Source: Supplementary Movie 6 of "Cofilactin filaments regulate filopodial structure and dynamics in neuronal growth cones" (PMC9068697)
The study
The authors use fluorescence imaging and cryo-electron tomography of cultured rat hippocampal neurons to ask how the actin-binding protein cofilin is arranged in growth cone filopodia, the thin protrusions at the growth cone edge, and how it relates to the actin bundles inside them and to their movements.

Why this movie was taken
It is the whole-cell live recording from which smaller regions were examined. A living embryonic (E18) rat hippocampal neuron, with no drug treatment described, co-expresses EGFP-tagged human cofilin and tdTomato-Lifeact, a small peptide that binds filamentous actin. Colours are swapped from the real fluorophores: cofilin is shown red and Lifeact green, so overlap looks yellow or orange. It is a single merged panel, taken with a Zeiss Airyscan 2 microscope and 40x dipping objective at room temperature, one image every 3 s for 10 min (201 frames). No clock or scale bar is visible in the frames provided.

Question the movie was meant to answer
Where are cofilin and filamentous actin in the growth cones and their filopodia, and how do the labelled structures and the filopodia move or change over time?

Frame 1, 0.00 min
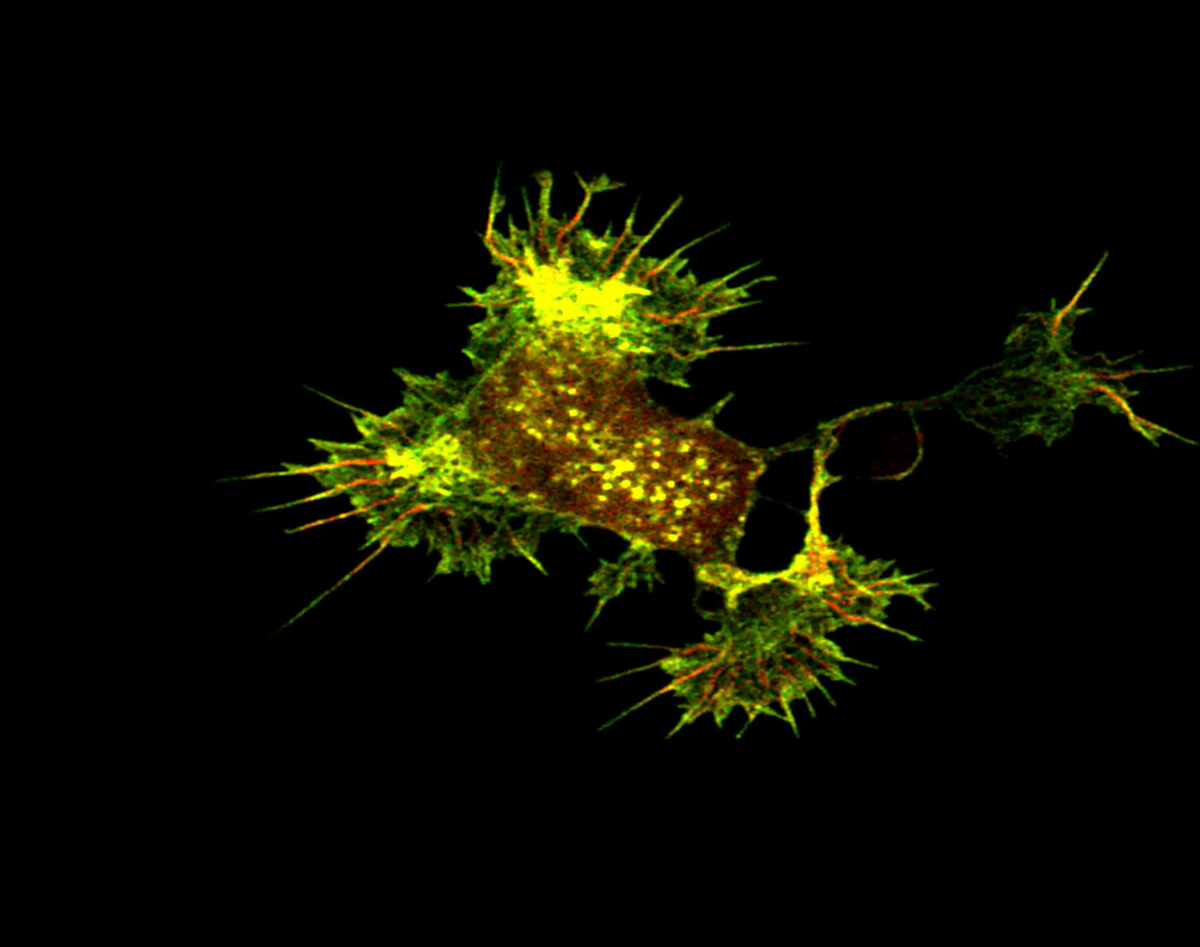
This young hippocampal neuron is still building its first processes: broad growth cones spread directly from the cell body, and thin neurites lead to others farther away. In each growth cone, actin forms a meshed veil crossed by bundles that extend into filopodia, which probe the surroundings. In growth cones generally, filaments assemble at the leading edge and filopodial tips, flow rearward with myosin's help, and are disassembled farther back. Cofilin drives much of that turnover, binding cooperatively to older ADP-actin, twisting the filament and promoting severing. The recording asks where cofilin sits on these bundles and whether its position changes as filopodia move.

At the start, cofilin is already unevenly distributed. It dominates over Lifeact in linear stretches along filopodial shafts and their roots within the veil, whereas Lifeact is relatively stronger in the veil and many outer filopodial segments. Cofilin-rich stretches probably mark decorated bundles, but cofilin can weaken Lifeact binding, so low Lifeact need not mean little actin. Both reporters are intense at the bases of the cones beside the soma, where thickness and saturation may exaggerate overlap. The soma has diffuse cofilin and puncta carrying both labels, of uncertain identity. Several filopodia are bent or kinked, but one frame cannot show their motion.

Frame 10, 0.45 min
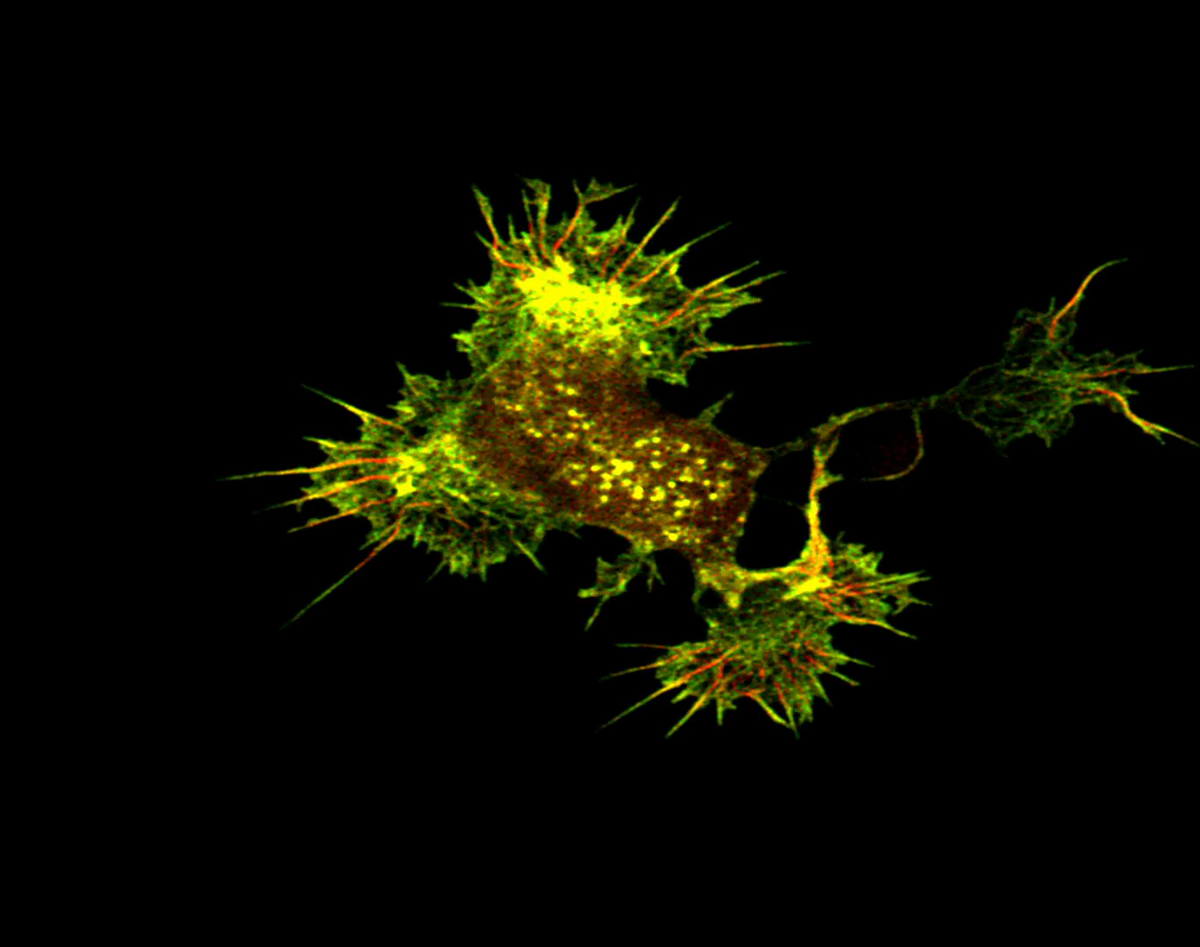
The growth cones are remodelling within seconds, mainly by moving and bending existing filopodia. In the distal cone, the long filopodium at its upper edge is nearly straight at first, then curves outward near its tip late in the interval, while cofilin stays prominent along its proximal shaft. In the upper cone beside the soma, a kinked filopodium sweeps sideways about its cofilin-rich root. This fits bundles moved at their base by actin flow and myosin pulling, with the cofilin-rich stretch possibly acting as a compliant segment, since cofilin makes isolated filaments more flexible. The movie has not yet shown that cofilin causes the bending.

Other cofilin-rich bundles in the side cone persist with nearly steady tips, so cofilin enrichment does not mean immediate disassembly. The dense actin at that cone's base loosens into smaller patches, probably through local network turnover or contraction. Most somatic puncta hold their positions, which favours anchored cortical actin structures over freely travelling vesicles.

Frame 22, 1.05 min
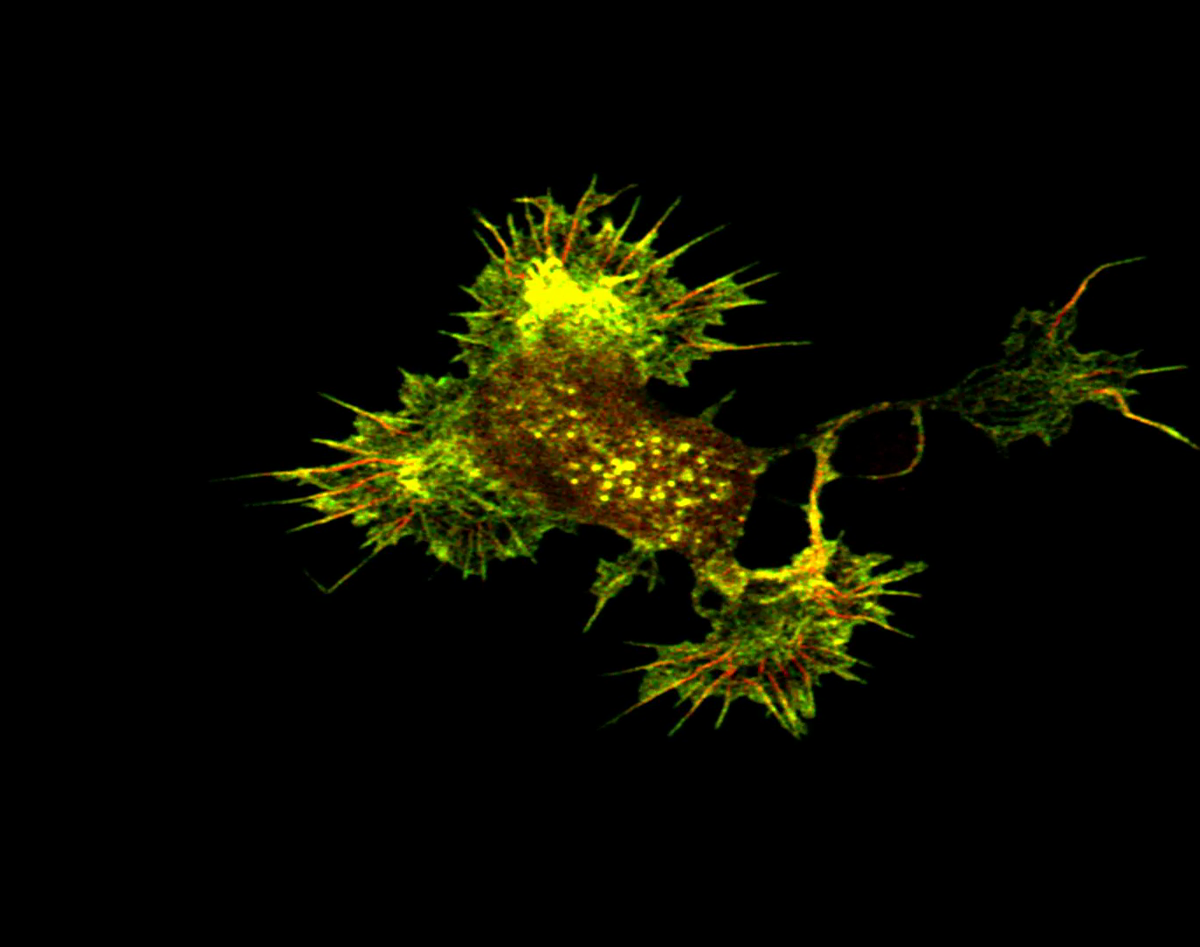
The side cone's long lower filopodium folds like a hinge: straight until about 0.60 min, it curves gently by 0.70 and bends sharply from about 0.95, its outer segment swinging back while the elbow slides toward the cone. Lost tip adhesion combined with rearward pull on the shaft could do this; in other cells, active twisting of the actin core also buckles filopodia [PMC8960877]. The kink lies in a thin, Lifeact-dominated stretch, well beyond the cofilin-rich root, so a compliant cofilin segment cannot explain every bend. In the distal cone, by contrast, the upper filopodium's cofilin-rich shaft leads into an outward bend that persists and reaches farther sideways, while its lower filopodium holds a kink.

In the upper cone, the kinked left filopodium's outer shaft foreshortens to a bright, blunt end, probably as it tilts out of focus. The dense actin and cofilin at this cone's base draw into a smaller area with finger-like extensions toward filopodial roots. Myosin contraction of converging bundles probably contributes, alongside filament turnover. The lower cone's veil meanwhile pushes outward between filopodia on its left side, consistent with local assembly outpacing retrograde flow, while many cofilin-rich bundles inside it persist.

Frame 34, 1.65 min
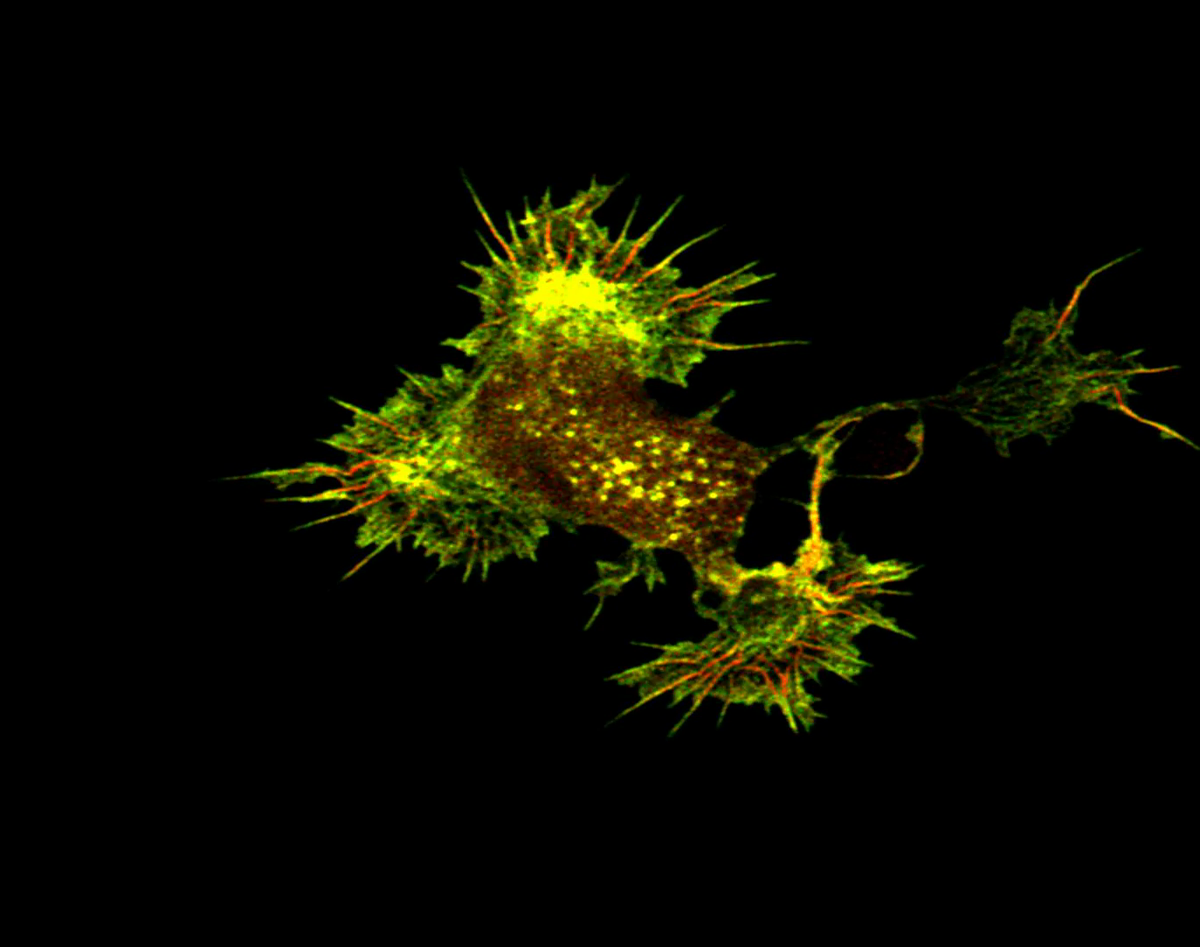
Filopodia are now taking opposite courses within the same cell. At the upper cone's outer left flank, the kinked, foreshortened filopodium straightens and regains its reach in about 9 s, between 1.10 and 1.25 min, with the newly visible outer stretch making up about a third of its final length. So abrupt a gain fits a folded shaft swinging back into focus better than tip assembly. Its shaft stays cofilin-rich and its outer stretch Lifeact-dominated. The side cone's hooked filopodium instead loses its whole outer segment between two successive images at about 1.25 min and remains short; the segment may have detached or folded out of focus. The distal cone's upper filopodium partly straightens, showing that its bend was reversible, while the kink in its lower filopodium tightens to nearly a right angle within the cofilin-rich stretch.

In the side cone, the uppermost long bundle bends near its cofilin-rich root while its tip holds its position. This suggests compression from behind against a held tip, without proving that cofilin softens the bundle.

The upper cone's basal mass loses its fingers and forms a compact band, while actin fibres align along the soma edge toward the side cone, probably through myosin contraction of the network into arcs.

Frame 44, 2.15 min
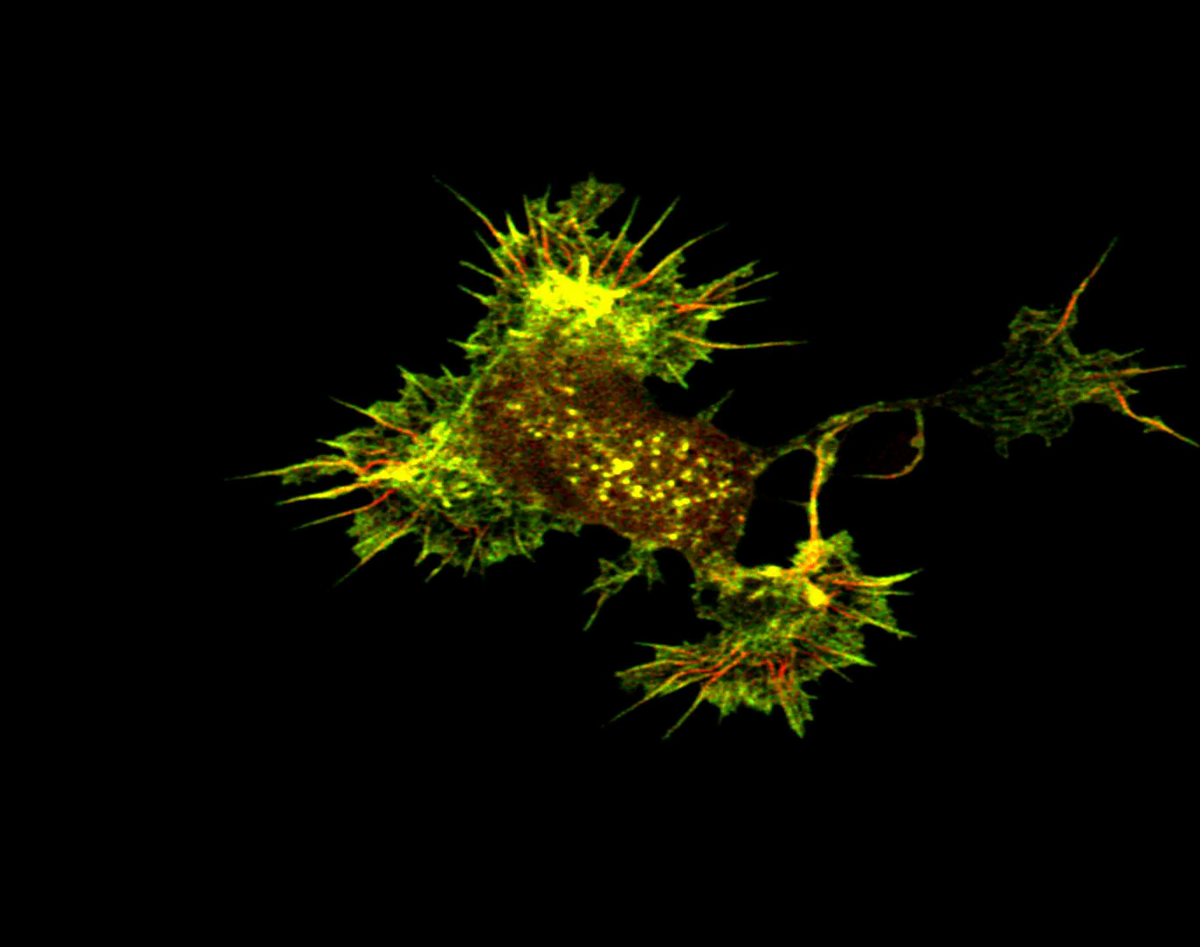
Decorated filopodial roots are being folded while contractile actin gathers behind the veils. In the side cone, the bend near the root of the uppermost long filopodium deepens into a V inside its cofilin-rich stretch and its tip begins to move back, as expected if the root is driven against a shaft that yields only slowly. In the distal cone, the lower filopodium's sharp kink appears to part: from about 1.75 min, signal weakens at its apex, and the inner limb and outer shaft look like separate cofilin-rich pieces. Severing of a strained, decorated bundle could explain this, but a bundle leaving focus could look similar. The distal cone's upper filopodium becomes almost straight with its cofilin-rich shaft intact, and the upper cone's left flank filopodium swings outward and curves. Decoration alone therefore does not set a bundle's fate.

Fibres along the soma edge merge into a more distinct, Lifeact-dominated cable between the upper and side cones, clearest from about 2.00 min, and nearby patches in the side cone draw into a band continuous with its dense root focus. The upper cone's basal mass shrinks while one thick projection, rich in both reporters, grows from about 1.90 min. In the lower cone, a compact node forms where cofilin-rich roots converge. Myosin pulling linked filaments together is a likely cause, though myosin is not labelled.

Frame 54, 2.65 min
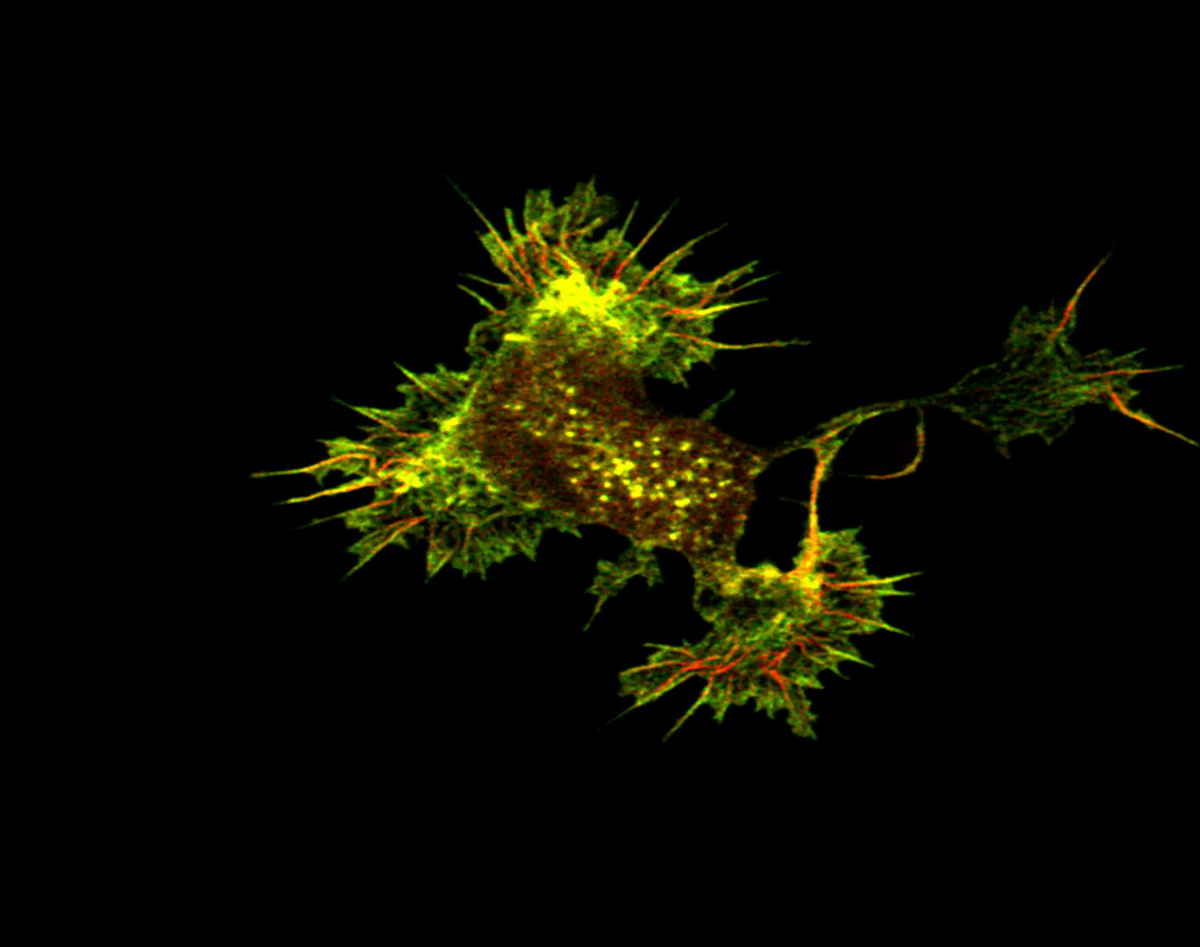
The side cone's uppermost long filopodium is being folded toward failure at its root. Its cofilin-rich stretch tightens from a V into a steep elbow with a short limb turned almost at right angles to the shaft, while the tip is drawn back and the root stays fixed in the base. By about 2.60 min, both reporters begin to thin at the elbow. Rearward flow and myosin pulling probably compress the bundle, and strain would concentrate where it is bent most; the reporters show the fold but not the force. In the distal cone, the lower filopodium's inner limb fades away while its outer shaft keeps its cofilin, so the part beyond the kink outlasts the root.

The actin nodes and cables behind the veils partly come apart. In the lower cone, the compact node loosens from about 2.40 min. The upper cone's thick projection tilts and narrows as the mass around it recedes, and the side cone's basal patches thin while a small dense focus forms on the soma-edge cable. Because diffuse soma signal dims too, some of this fading is probably a focus or bleaching effect. The lower cone's cofilin-rich bundles bend and converge into a more continuous, branched-looking array.

The upper cone's veil advances between its left-hand filopodia, probably by branched assembly, embedding shafts that projected freely. The distal cone's upper filopodium changes little.

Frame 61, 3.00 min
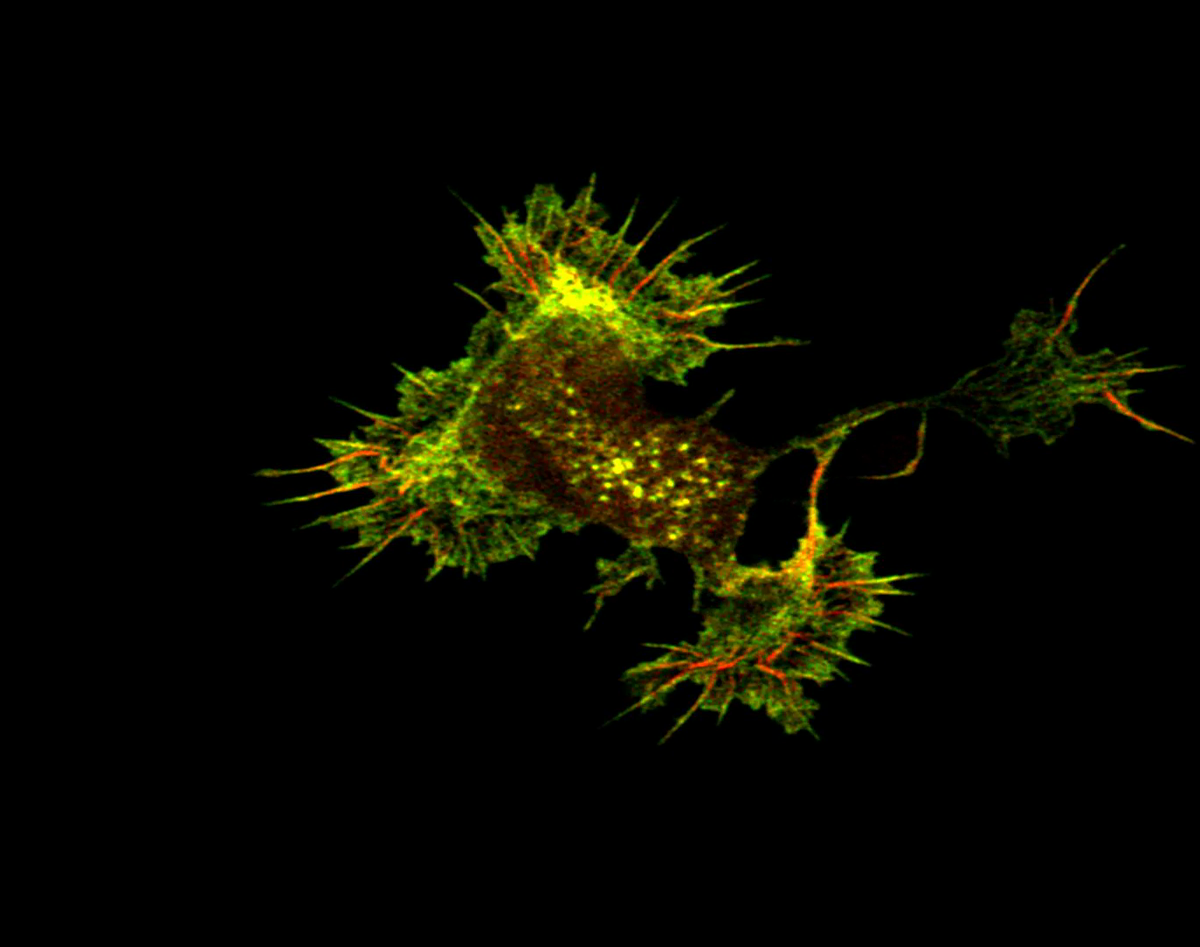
The folded bundle in the side cone breaks. Between about 2.65 and 2.75 min, its outer shaft separates at the elbow from the short cofilin-rich limb still fixed in the base, and a gap with less than half the cofilin signal of the ends on either side persists to 3.00 min. Lifeact falls there too, so this is loss of actin continuity rather than of cofilin alone, although a few remaining filaments could go unseen. The break lies inside the decorated stretch, where bending was sharpest. In purified systems, partly decorated filaments sever at the edges of cofilin clusters and strain speeds this [PMC7961102], so mechanical strain and cofilin could act together. The freed shaft stays cofilin-rich and its tip, now swollen, holds its position, probably anchored outside. The filopodium below it extends slightly with its decorated shaft intact.

The soma-edge focus shrinks from about 2.75 min and is nearly gone by 3.00, the side cone's patches spread into a finer mesh, and the upper cone's basal mass narrows and points toward its filopodial roots. Shared dimming with the soma makes disassembly hard to measure here, but the shape changes are real.

The distal cone's upper filopodium curves outward again beyond its cofilin-rich shaft, and the lower cone's veil withdraws beside the soma, leaving a thin strand.

